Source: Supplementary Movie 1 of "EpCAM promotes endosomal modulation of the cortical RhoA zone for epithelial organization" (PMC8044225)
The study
The authors compare isolated human intestinal epithelial Caco2 cells that have normal EpCAM with cells in which EpCAM is knocked down by shRNA. They ask whether EpCAM affects cell shape, movement and the contractile actin-myosin network in cells plated at low density.

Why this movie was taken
It is the control. The cells are Caco2 shNT, a stable line carrying a non-targeting shRNA, so EpCAM is not knocked down. There is no fluorescent marker: this is phase contrast, in grey, with a 20x objective. Cells were plated on collagen-coated glass-bottom dishes after 1 h in mitomycin C to prevent division; according to the paper, filming of spreading started right after seeding. Single panel, one frame every 6 min for 3 h (the general methods say 10 min, but the movie description and frame count fit 6 min). The clock at top left appears to read hours:minutes. Scale bar 30 µm.

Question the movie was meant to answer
What do control cells do on collagen over the first hours of filming, in attachment, shape and position?

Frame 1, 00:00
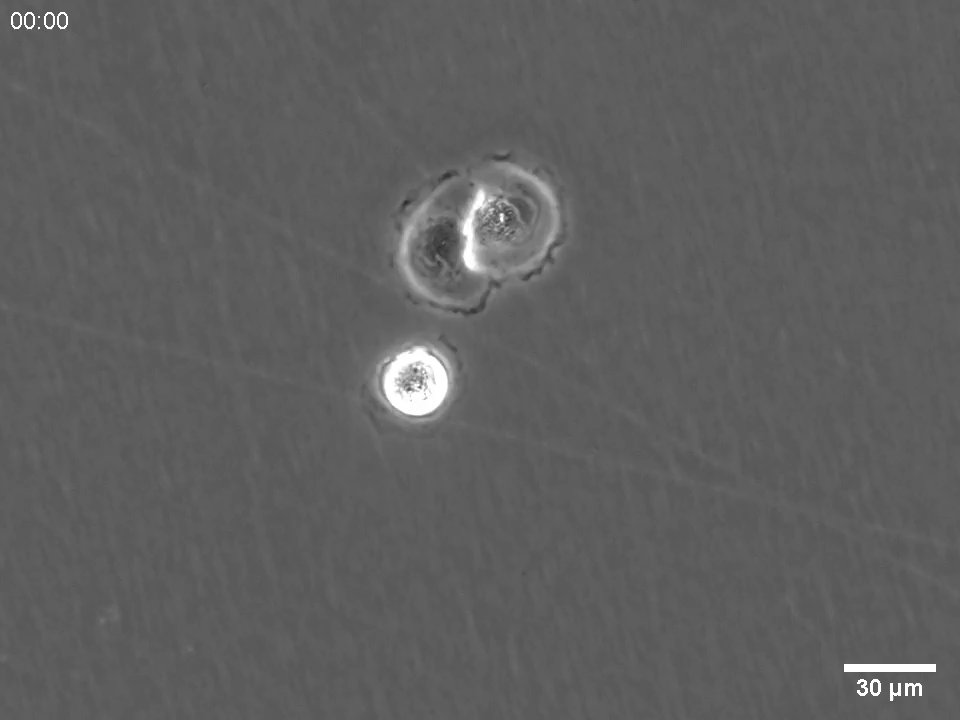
These are human intestinal epithelial cells settling on collagen, with EpCAM levels left intact by the non-targeting shRNA. In other adherent cells, integrins bind the collagen, actin polymerisation pushes a thin lamella outward, and myosin II contractility resists and shapes that advance. The balance sets how far a cell flattens, whether it stays round or polarises, and whether it moves. EpCAM is being tested as a regulator of that balance, and this control supplies the normal behaviour. Mitomycin C should keep division from confusing the picture.

The cells are at different stages of attachment. A lone cell is still nearly spherical, about 20 µm across, and its thickness makes it strongly phase-bright; the faint, thin fringe and short dark fold around it suggest it has already begun to put out lamella. Just beyond it, two touching cells are already flattened, so their organelle-rich centres show through, surrounded by a thin margin with dark, scalloped edges that are probably ruffles. Their shared border is bright, meaning the cells stand tall or steep there; cadherin adhesion probably holds them, but nothing here labels it. Such advanced spreading suggests the pair attached earlier or that some time passed before filming. Movement cannot be judged from one frame.

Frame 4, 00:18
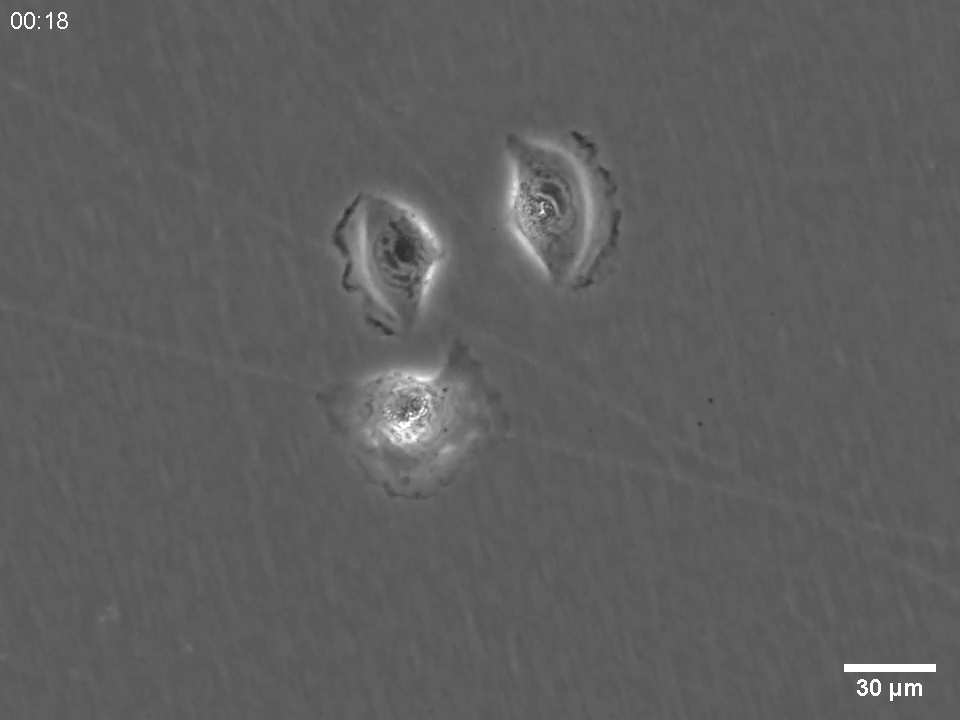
The touching cells pull apart and become two polarised migrating cells. By 00:06 only a thin bridge joins them; by 00:12 it has gone, and each cell keeps its ruffled lamella on the outer side while the former contact becomes a steep, bright rear. Their bodies have each moved roughly 13–15 µm in opposite directions, near 0.8 µm/min. Probably actin polymerisation drives the outer fronts while myosin II contracts the rears, and the opposing traction breaks the contact. That resembles contact inhibition of locomotion, but the bridge could also be a remnant between sister cells; phase contrast cannot distinguish these. I earlier suggested cadherins held the pair, but any such adhesion was too weak or immature to last.

The lone cell spreads fast, from a 20 µm sphere to a thin sheet about 60 µm wide, losing most of its halo as it flattens. Its spreading is uneven: a concave edge facing the left-moving cell, between protruding lobes, suggests local tension.

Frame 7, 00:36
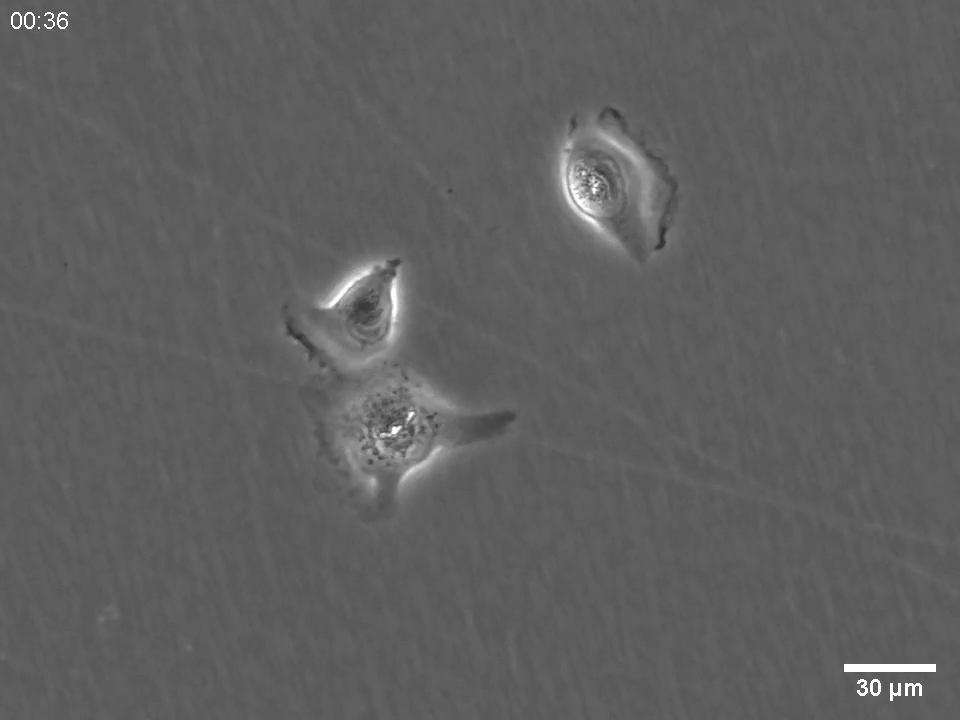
The two separated cells keep migrating, but only one continues directly away. The right-hand cell holds its ruffled front and advances about 18 µm, roughly 1 µm/min. The other swings its front around and travels about 23 µm toward the spread cell, reaching its margin by about 00:30. At 00:36 its dark ruffles persist along the free edge but are missing where the cells meet, so contact may be quieting protrusion locally; overlap of thin lamellae could also hide them. Its rear has drawn into a narrow, bright-sided point, probably a tail still held by adhesions.

The formerly round cell shifts from all-round spreading to an uneven, polarised shape. It keeps broad lamella on the side away from its long arm, while the margins beside that arm pull in. The arm's tip stays nearly fixed from 00:24, so retraction around an anchored adhesion, probably driven by actomyosin tension, explains it better than outgrowth. The earlier concavity was temporary: lamella fills toward the approaching neighbour.

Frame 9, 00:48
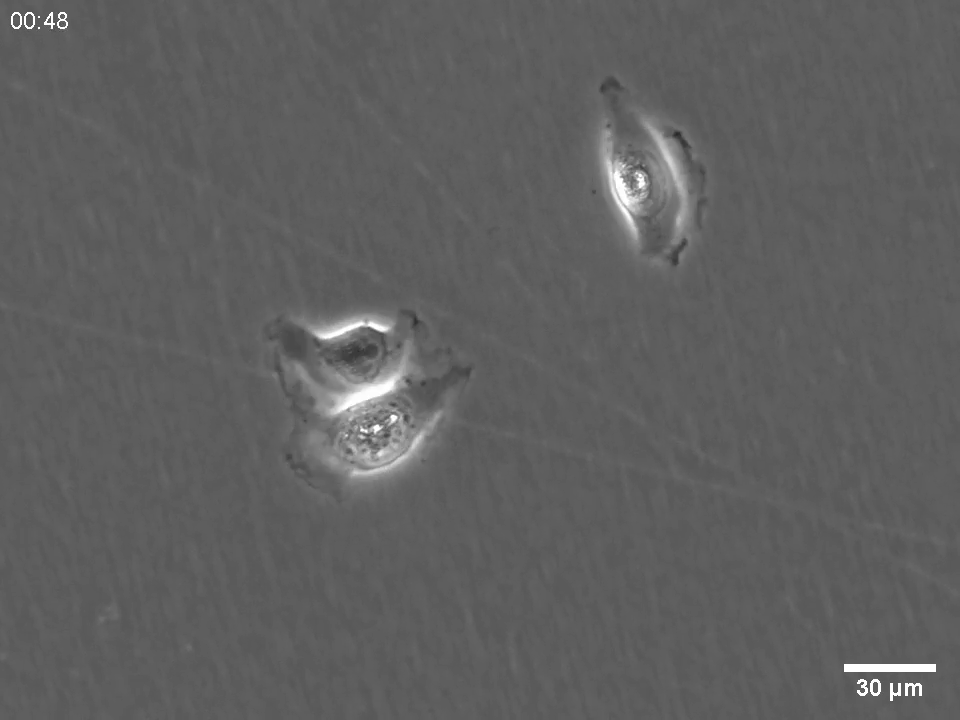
The two left cells now press together instead of parting. The migrating cell drives its body about 14 µm toward its neighbour and lets go of its narrow tail, so its rear becomes a steep, concave edge. The neighbour releases its long arm by 00:42, so the adhesion I thought was anchoring its tip did not last. It pulls in its far side to a smooth, steep margin and puts out new lamella beside the contact. With the bodies crowded together, the border turns bright and tall, while ruffled lamellae persist mainly at its two ends. Protrusion is probably suppressed along the contact and actomyosin is tightening the free sides; cadherin adhesion may help, but compression alone could also raise the border. Contact therefore does not always cause prompt repulsion, weakening a simple contact-inhibition account.

The solitary cell moves on at about 1 µm/min, its ruffled front still leading, while its ends stretch sideways to the direction of travel, giving a crescent-like shape.

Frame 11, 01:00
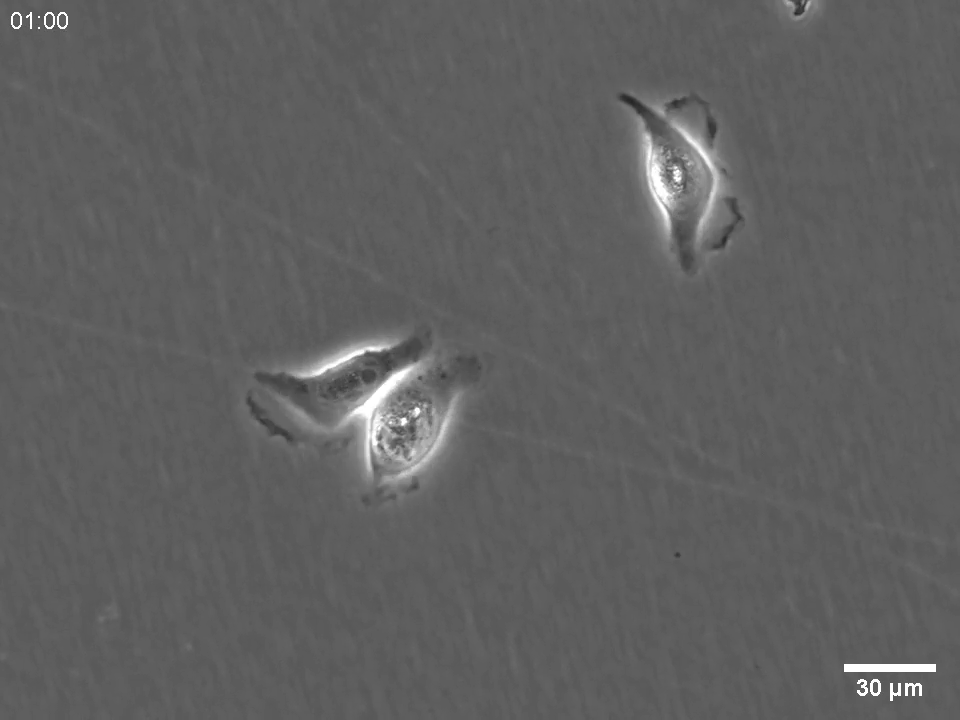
The pressed pair begins to come apart at one end, so their contact may delay repulsion without abolishing it. By 00:54 the formerly round cell has narrowed its broad left lamella into a dark arm and carries thin ruffles along its underside. By 01:00 it has drawn that arm in, leaving a steep margin, and its body has pivoted and shifted about 10 µm to the right behind a lamella at its upper right. A wedge opens between the cells, while the bright border persists higher up. The other cell's body moves about 9 µm downward and flattens into an elongated shape, with a ruffled lamella at the mouth of the wedge. Retraction by myosin and freed protrusion probably act together; any junction seems limited or immature.

The solitary cell keeps moving at about 1 µm/min, but its front splits into two ruffled lobes. Its body advances about 13 µm while its tips move only about 5 µm, becoming narrow arms, probably stretched between lingering adhesions.

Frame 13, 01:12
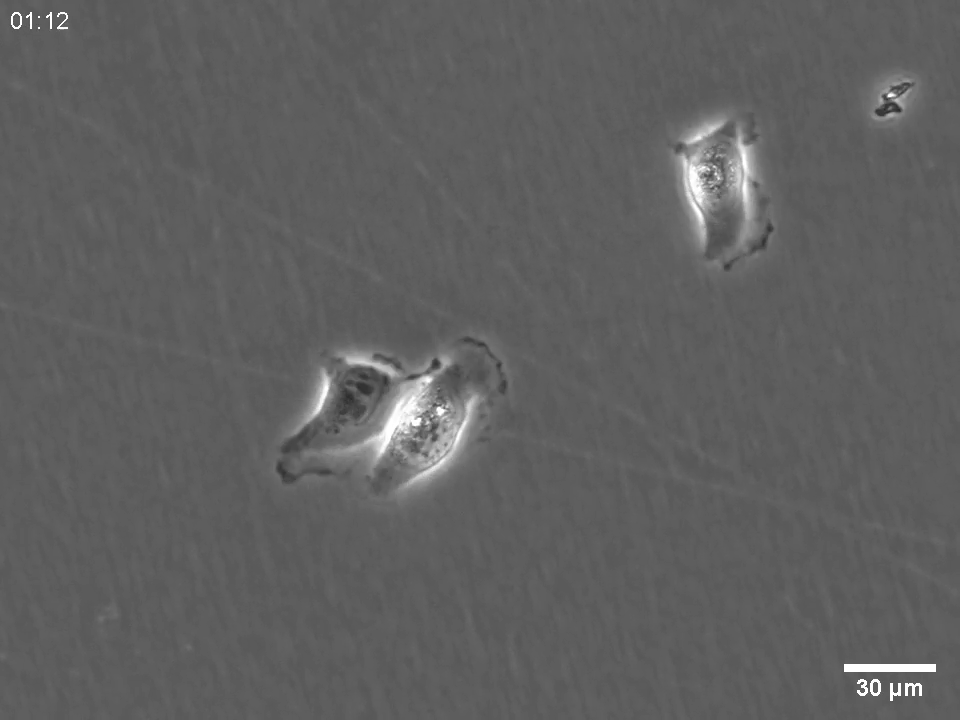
The pair's separation stalls: the two cells stay in contact while each reorganises its protrusions. The formerly round cell narrows its lower end and moves its body about 8–9 µm to the right, and its smooth leading tongue opens by 01:12 into a fan with a dark ruffled rim. Its neighbour starts new ruffles on its previously steep upper margin at 01:06, then draws in its long ends and becomes broader, with thin lamella appearing to extend into the wedge. Local actin assembly probably rebuilds these fronts while myosin shortens unproductive arms. The opening I read as delayed repulsion is therefore not a committed separation; adhesion, or simple overlap, could keep them together.

The solitary cell keeps near 1 µm/min, its body advancing about 13 µm. Its long upper arm is gone by 01:06 with no clear change of speed, supporting stretched adhesions that eventually release. The cell then shortens into a blockier shape, and ruffling concentrates in its lower lobe as the upper one shrinks.

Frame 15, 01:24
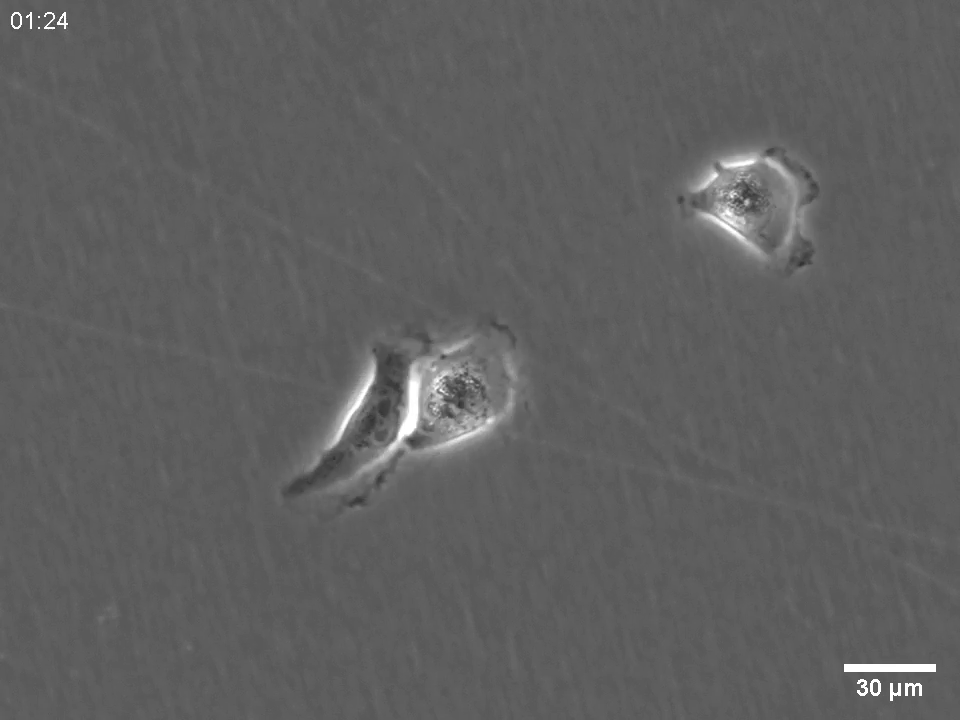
The two cells stay in contact but slide past each other along it, rather than moving as a unit. The formerly round cell carries its body about 11 µm up and right as its lower tail draws in. It then broadens and flattens into the area of its fan, leaving only a short ruffled rim ahead. Its neighbour's body moves about 10 µm down and right, toward its own lower end, and narrows into a roughly 60 µm spindle with a steep outer side, its lower tip almost fixed. By 01:24 this cell carries ruffles below the contact, into ground the tail vacated. A border that stays bright while the bodies shear past each other suggests that any adhesion can slip or remodel, but simple crowding is not excluded.

The solitary cell advances about 12–13 µm while turning downward. It is slow, near 0.8 µm/min, as its rear arm stretches at 01:18, then faster, near 1.3 µm/min, once that arm is gone by 01:24, leaving a shorter tail lower down, probably at a separate adhesion. Lost drag could explain the gain. Ruffling returns at the upper front lobe, so the lower lobe's dominance I described was temporary.

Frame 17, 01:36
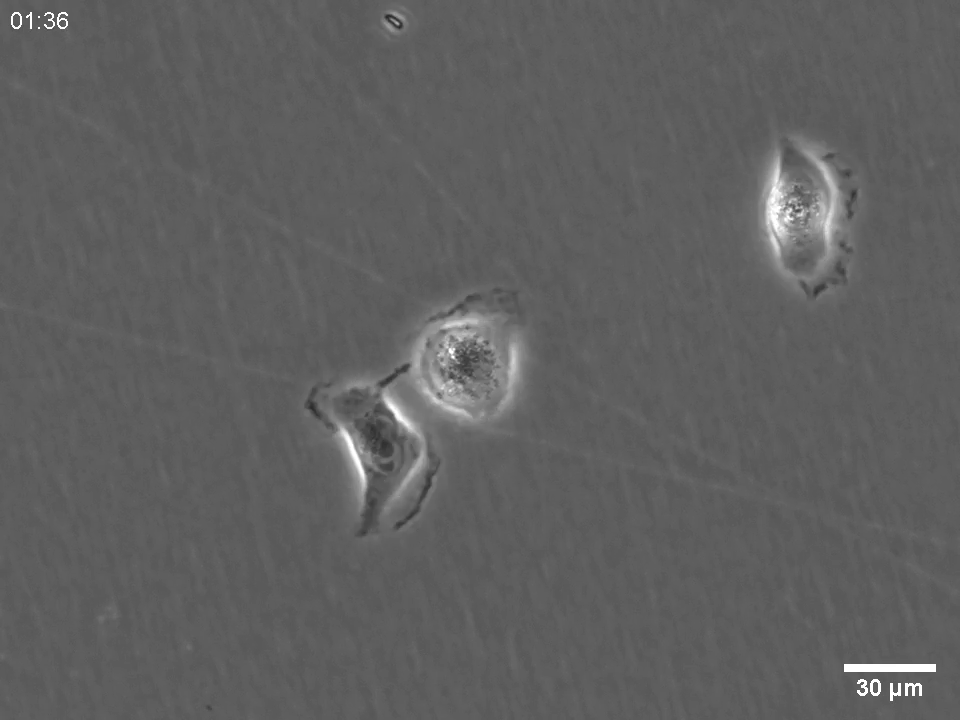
The pair's contact now collapses, so the bright border that persisted while they slid did not lock them together. By 01:30 it has shrunk to a point beside a narrowing arm of the spindle-shaped cell. By 01:36 a gap separates the bodies, and only that thin strand reaches toward the neighbour, perhaps still touching it. The spindle's lower tip, almost fixed before, moves about 28 µm as the tail shortens and swings under the body. New ruffles appear at its upper left while those at its lower right persist. Probably a tail adhesion released and myosin tension, redistributed through the cell, helped peel the contact. The formerly round cell moves about 9 µm upward behind a widening lamella and becomes compact and smooth-sided.

The solitary cell reaches about 1.5 µm/min as its last tail detaches by 01:30. Its rear catches up with its front, and its two lobes merge into a nearly continuous ruffled edge across a roughly 50 µm transverse shape. It heads mainly rightward, so its downward turn did not last.

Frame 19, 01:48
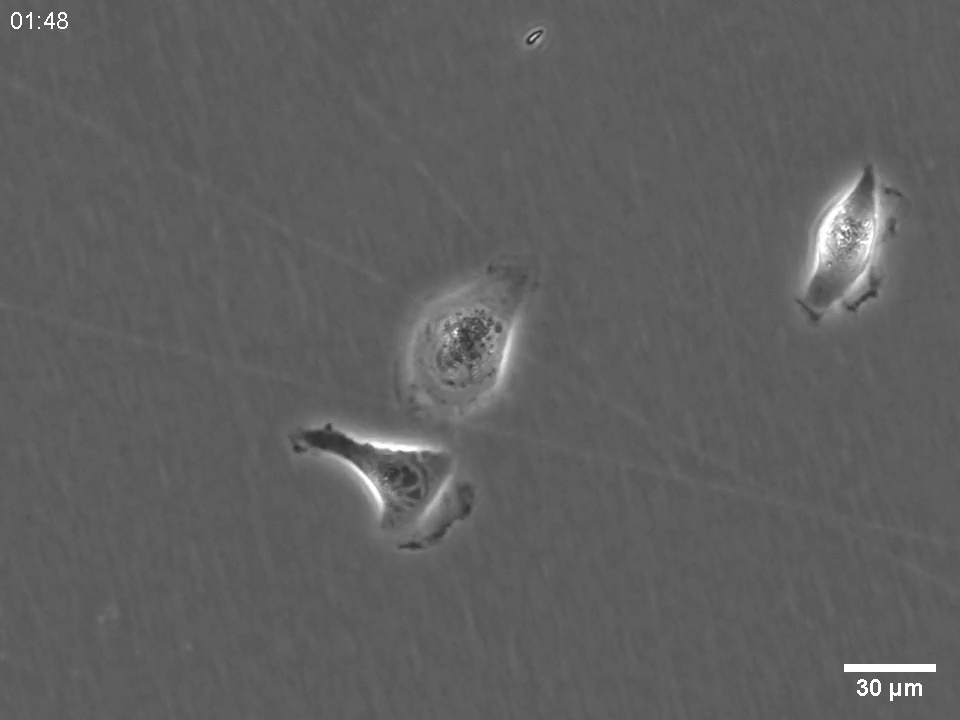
The former pair is now fully separated, and each cell rebuilds its shape without a partner. The spindle-shaped cell draws its connecting strand back to a stub by 01:42 and loses it by 01:48. Its body moves about 12 µm away, down and right, behind a persistent ruffled front. Its left arm narrows into a long tail between steep concave margins while its ruffles shrink, so the earlier competition between fronts is probably resolving as actomyosin tension shortens the weaker side.

The formerly round cell moves its body only about 5 µm but loses much of its bright halo and flattens. Thin lamella opens on its left and underside, including the side facing its former partner, while its right edge stays steep. Loss of contact may have freed protrusion there, though simple relaxation could also spread it.

The solitary cell holds about 1.5 µm/min, now angled downward again. Its body narrows and brightens, suggesting it is becoming thicker, while the upper ruffles dwindle and the lower ones persist.

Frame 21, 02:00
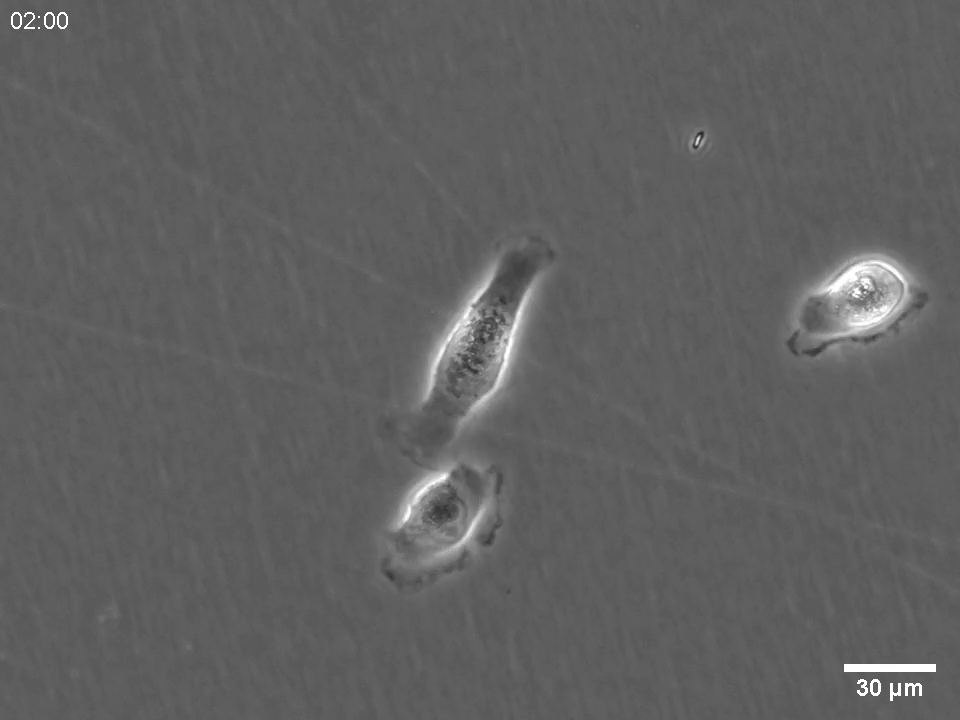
The formerly round cell becomes bipolar: it stretches to about 80 µm with a ruffled lamella at each end, while its body shifts only a few micrometres. Its broad left lamella draws in from 01:54 and both flanks turn steep, so the flattening I described was temporary. Opposed fronts probably pull against each other while actomyosin tension narrows the middle. The lower lamella extends toward its former partner and by 02:00 reaches or nearly touches that cell's rear, so the earlier separation did not leave lasting avoidance.

The partner withdraws its long left tail, its tip moving about 19 µm by 01:54, and the tail is gone by 02:00. Its front then curves round the lower and right sides as the body advances about 15 µm. This supports one front winning.

The solitary cell now travels mainly downward at about 1.7 µm/min. Its upper tip is absorbed into a rounded, bright rear and its ruffles join along the leading side, so polarity reorients without stopping movement.

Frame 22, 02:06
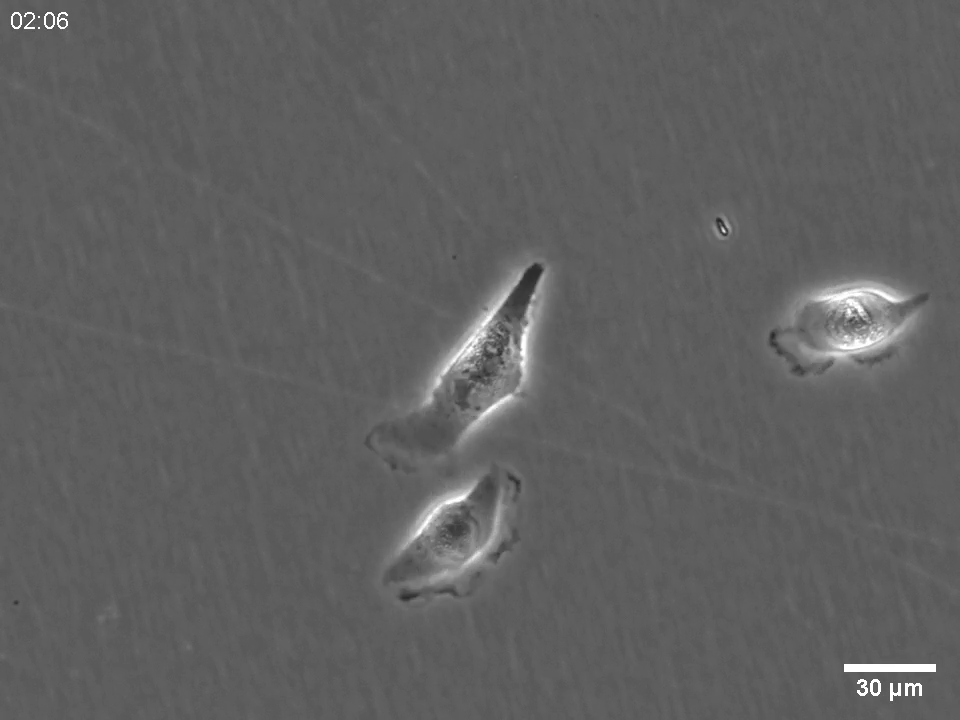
The formerly round cell breaks its two-front stalemate: the upper lamella collapses and the lower one becomes the leading end. Its ruffled upper fan shrinks to a narrow, dark, smooth-sided tail whose tip draws back about 8 µm, while the body moves about 8 µm downward. Probably actin assembly fades at that end and myosin tension pulls it in against remaining adhesions. The lower lamella turns about 7 µm leftward, away from its former partner, and a clear gap opens, so the touch or near-touch at 02:00 did not hold. Local repulsion could explain the turn, but the partner is also leaving.

That partner's body moves about 9 µm down and right behind its ruffled front, while its two ends lag and stretch it across its path.

The solitary cell keeps about 1.6 µm/min but veers down and left. Its right front lobe loses its ruffles and becomes a thin tail with a nearly fixed tip, probably still adherent, as ruffling shifts to the lower left: a former front turned rear.

